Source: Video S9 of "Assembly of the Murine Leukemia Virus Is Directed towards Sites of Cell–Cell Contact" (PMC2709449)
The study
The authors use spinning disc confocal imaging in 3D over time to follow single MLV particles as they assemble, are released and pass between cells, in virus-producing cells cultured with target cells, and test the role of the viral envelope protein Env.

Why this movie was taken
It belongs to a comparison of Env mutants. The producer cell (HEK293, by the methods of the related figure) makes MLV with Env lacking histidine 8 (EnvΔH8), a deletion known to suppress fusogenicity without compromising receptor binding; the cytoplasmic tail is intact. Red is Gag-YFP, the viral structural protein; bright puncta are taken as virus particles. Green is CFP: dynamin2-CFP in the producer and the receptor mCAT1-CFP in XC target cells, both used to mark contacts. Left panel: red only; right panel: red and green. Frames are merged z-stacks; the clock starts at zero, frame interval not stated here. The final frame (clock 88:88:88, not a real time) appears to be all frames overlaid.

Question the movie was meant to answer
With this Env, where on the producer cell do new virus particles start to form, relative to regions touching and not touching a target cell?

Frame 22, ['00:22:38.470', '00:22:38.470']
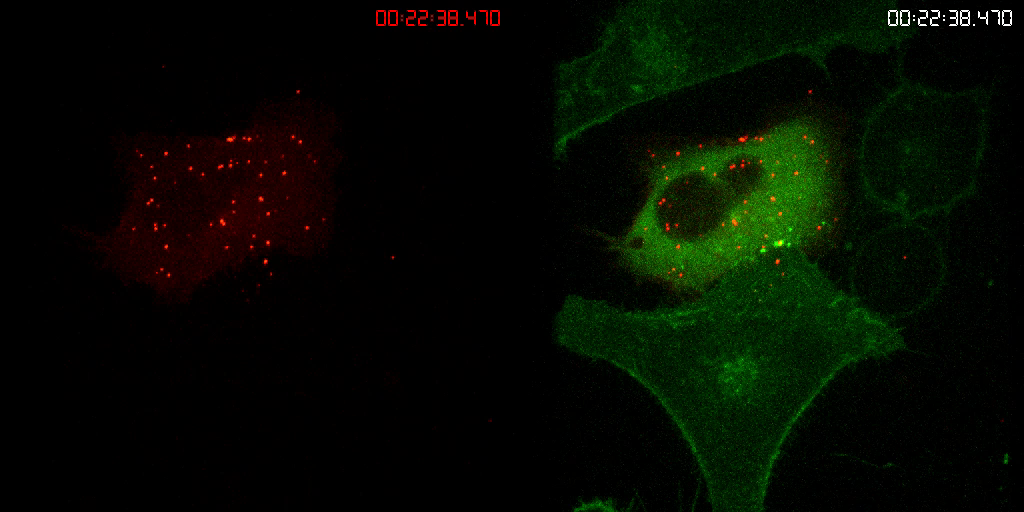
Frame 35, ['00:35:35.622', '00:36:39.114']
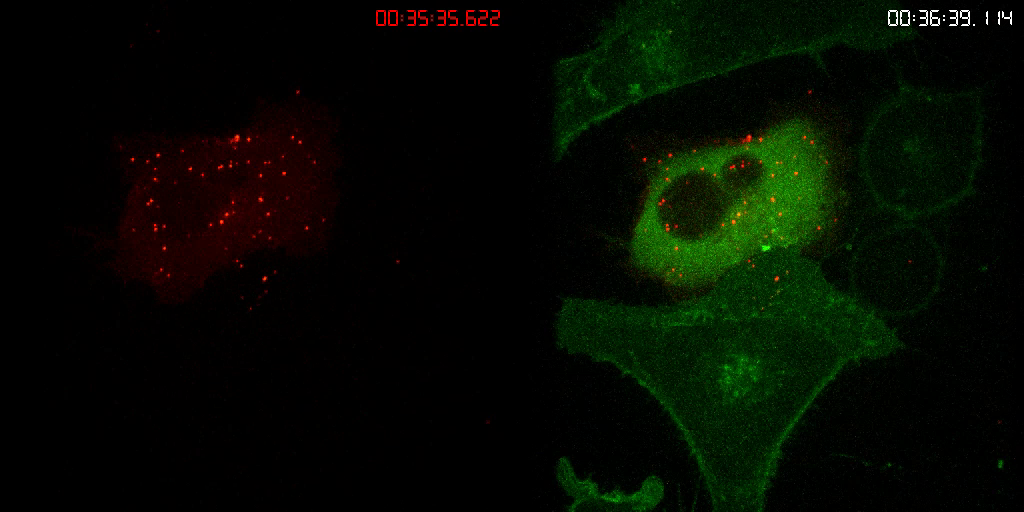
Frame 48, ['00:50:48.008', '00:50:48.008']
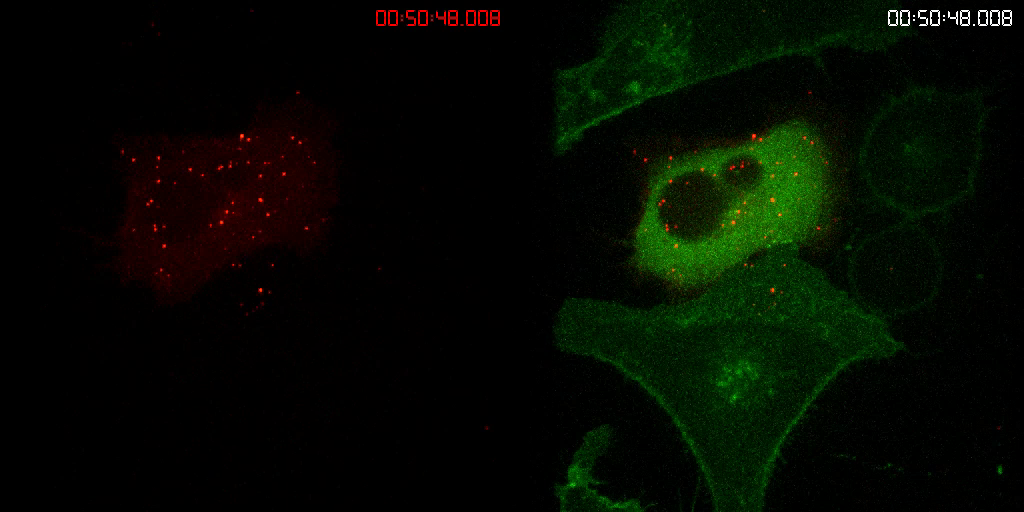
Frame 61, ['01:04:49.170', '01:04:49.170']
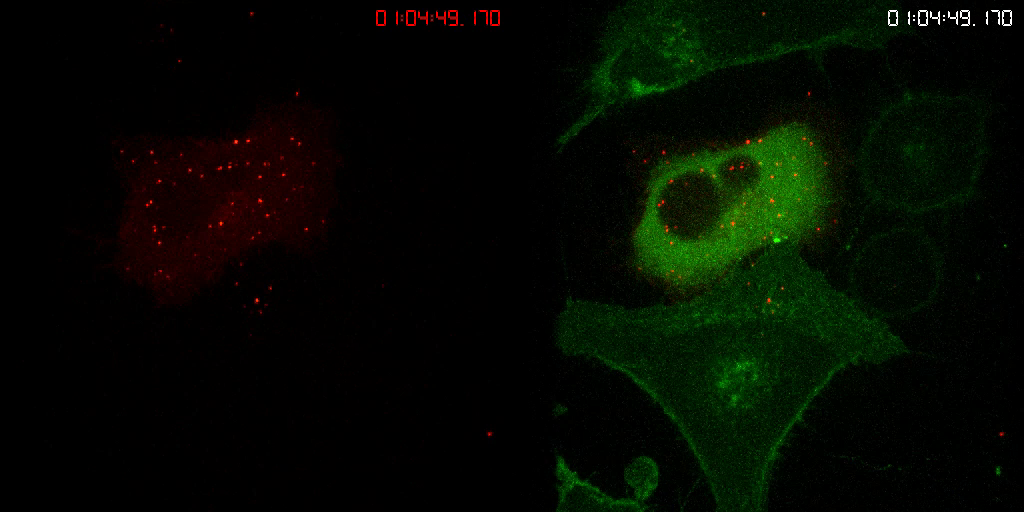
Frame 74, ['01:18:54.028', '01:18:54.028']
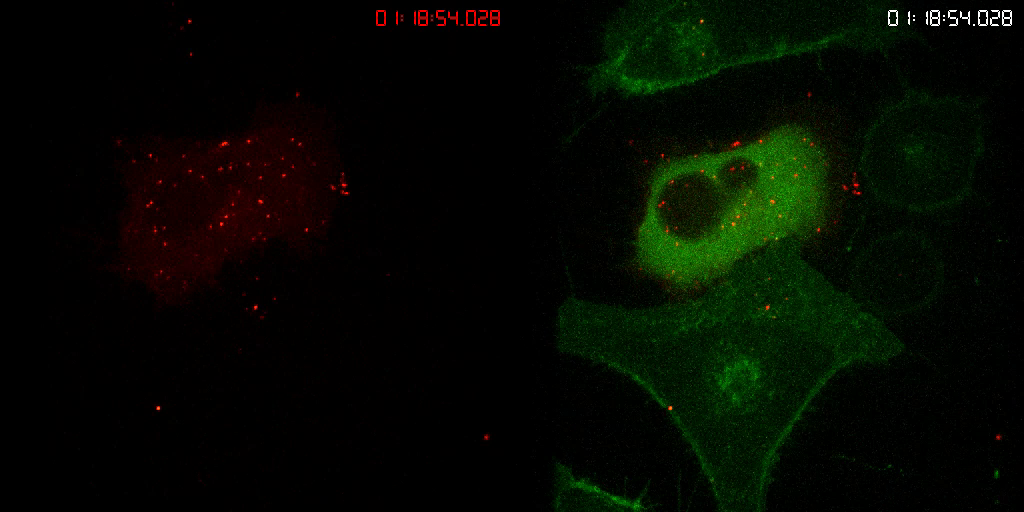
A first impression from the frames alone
New Gag puncta favour the contact although the Env fuses poorly. Seen: five puncta grow gradually in place at or just inside the border, against two clear starts elsewhere (free-edge corner, and between the nucleus-like areas). The border strip is a minor part of the projected cell. Known: deleting H8 suppresses fusogenicity but keeps receptor binding, and the cytoplasmic tail is intact. Inference: receptor engagement plus the tail may be enough to bias where Gag nucleates, without efficient fusion. This is one cell with few events, scored by eye in a merged stack.

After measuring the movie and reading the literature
Virus assembly favours contact patch despite fusion-poor Env
In one cell making mouse leukemia virus with a poorly fusing envelope protein, new virus particles start more often per unit area at the marked contact patch with a target cell, and the source paper already counts and reports this for this very cell.

The question was whether a producer cell whose Env binds receptor but fuses poorly still starts new MLV particles where it touches a target cell.

First, what cannot be shown here. Fusion, receptor binding and tail signalling are not measured, z is merged, and this is one cell. A width-free test found no significant tendency for starts to lie near the target edge (p=0.17, 0.42 and 0.057 for all, brighter and gradual starts). The contact is favoured only where it is marked, and only per unit area.

Four of the reader's five contact starts are sound: puncta at f24, f29, f62 and f79 rise gradually at previously empty sites. The fifth, f27, failed my filter, and f24 and f27 lie 3.4-4.8 um from the target edge. Other border puncta (f28, f46, f87) enter bright and move, which is arrival or transfer.

The comparison count is too low. In-place starts on the rest of the surface include f25, f50, f57, f64 and f66; 9 of my 14 brighter starts lie outside the hot spot, and the authors count 8 of 15 outside.

Per area, CFP-bright spots set without reference to the events hold 2-7 of 14 brighter starts in 3-19% of the cell, 3.7- to 9-fold, with p<0.05 in seven of nine settings; including faint starts this falls to 2.3- to 5.2-fold. Geometric strips give 2.5- to 5.1-fold, significant for those 14 starts at one of five widths. The size of the effect therefore depends on how contact is drawn. The authors show the same dependence in another cell, 54.5x against 14.7x.

The two comparison movies fit but are weak. Tail-deleted Env (S10) shows no consistent enrichment in 15 starts; wild type (S5) has 19 of 34 starts in the target-facing third.

All of this is in the source paper. Fig. 11D is this cell, 18.45X. Table S3 gives 7 starts in 44.4 um2 of contact and 8 in 937 um2 elsewhere, with enrichment in 4 of 4 EnvDeltaH8 cells and none in 4 of 4 tail-deleted cells. The text says polarization was unaltered for EnvDeltaH8, lost without the tail, and proposes tail signalling while leaving altered contact dynamics open. DeltaH8 was used because tail deletion alone can cause cell fusion. The reader's inference is thus the paper's own design. Later HIV-1 work also ties the Env tail to Gag at contacts.

The finding is right in direction at the marked patch, miscounted elsewhere, and not new.

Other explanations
(1) Chance on a small area: p=1.8e-6 for the authors' counts in their hand-drawn zone (7/15 in 4.5%), but p is 0.0004-0.070 for my masks and not significant by distance. 0.15.
(2) Particles arriving from another plane or from elsewhere: true of f28, f30, f46, f64 (259,271) and f87, which enter bright and move; possible for f27; unlikely for f24, f29, f62, f79. Needs the unmerged z-stack, which is not available, so not excluded. 0.1 for these four.
(3) More membrane or thickness at the contact: diffuse Gag weighting changes the area share only 4.2 to 4.5%, but folded contact membrane is untested. 0.15 as contributor.
(4) Zone definition: the zone is marked by dynamin/receptor accumulation, which may itself follow assembly or adhesion, and the fold falls when the mask widens. The authors show the same dependence in another cell: 54.5x time-resolved, 14.7x overlaid. It likely sets the size of the effect; 0.2 that it creates it.
(5) Detection bias: old puncta in the zone fall 12 to 3 against 64 to 46 in the producer, easing detection of starts there. 0.2 as contributor.

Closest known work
PMC2709449 (opened; source paper): same cell, same area-normalised result, same explanation; its count is 7 versus 8 rather than 5 versus 2. Nothing is left as new.
PMC8778169 (opened, passages): HIV-1 Env tail residue W757 needed to bring Env and Gag to T-cell contacts; same kind of tail dependence, different virus and cells, and that mutation also harms fusion.
PMC6334456 (search abstract only): Env then Gag at HIV-1 T-cell synapses; no fusion-poor MLV Env.
PMC3585150 (search abstract only): HIV-1 Env recruited to Gag assembly sites through its tail; not about cell contact.

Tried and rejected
Unfiltered track starts: many were bright particles entering by motion, broken tracks or flicker. Width-free distance test: did not support a border-wide bias. 6 px strips: too thin (1/14). The hand-placed hot-spot box was post hoc, so I replaced it as main evidence by CFP-spot masks set without the events; its 6/20 entry in a check should be 5/20. S10 contact fraction depended on threshold and dilation, so only the lack of consistent enrichment is used. S5 had only a one-third split. The reader's 5-to-2 ratio is rejected as an undercount of free-surface starts.

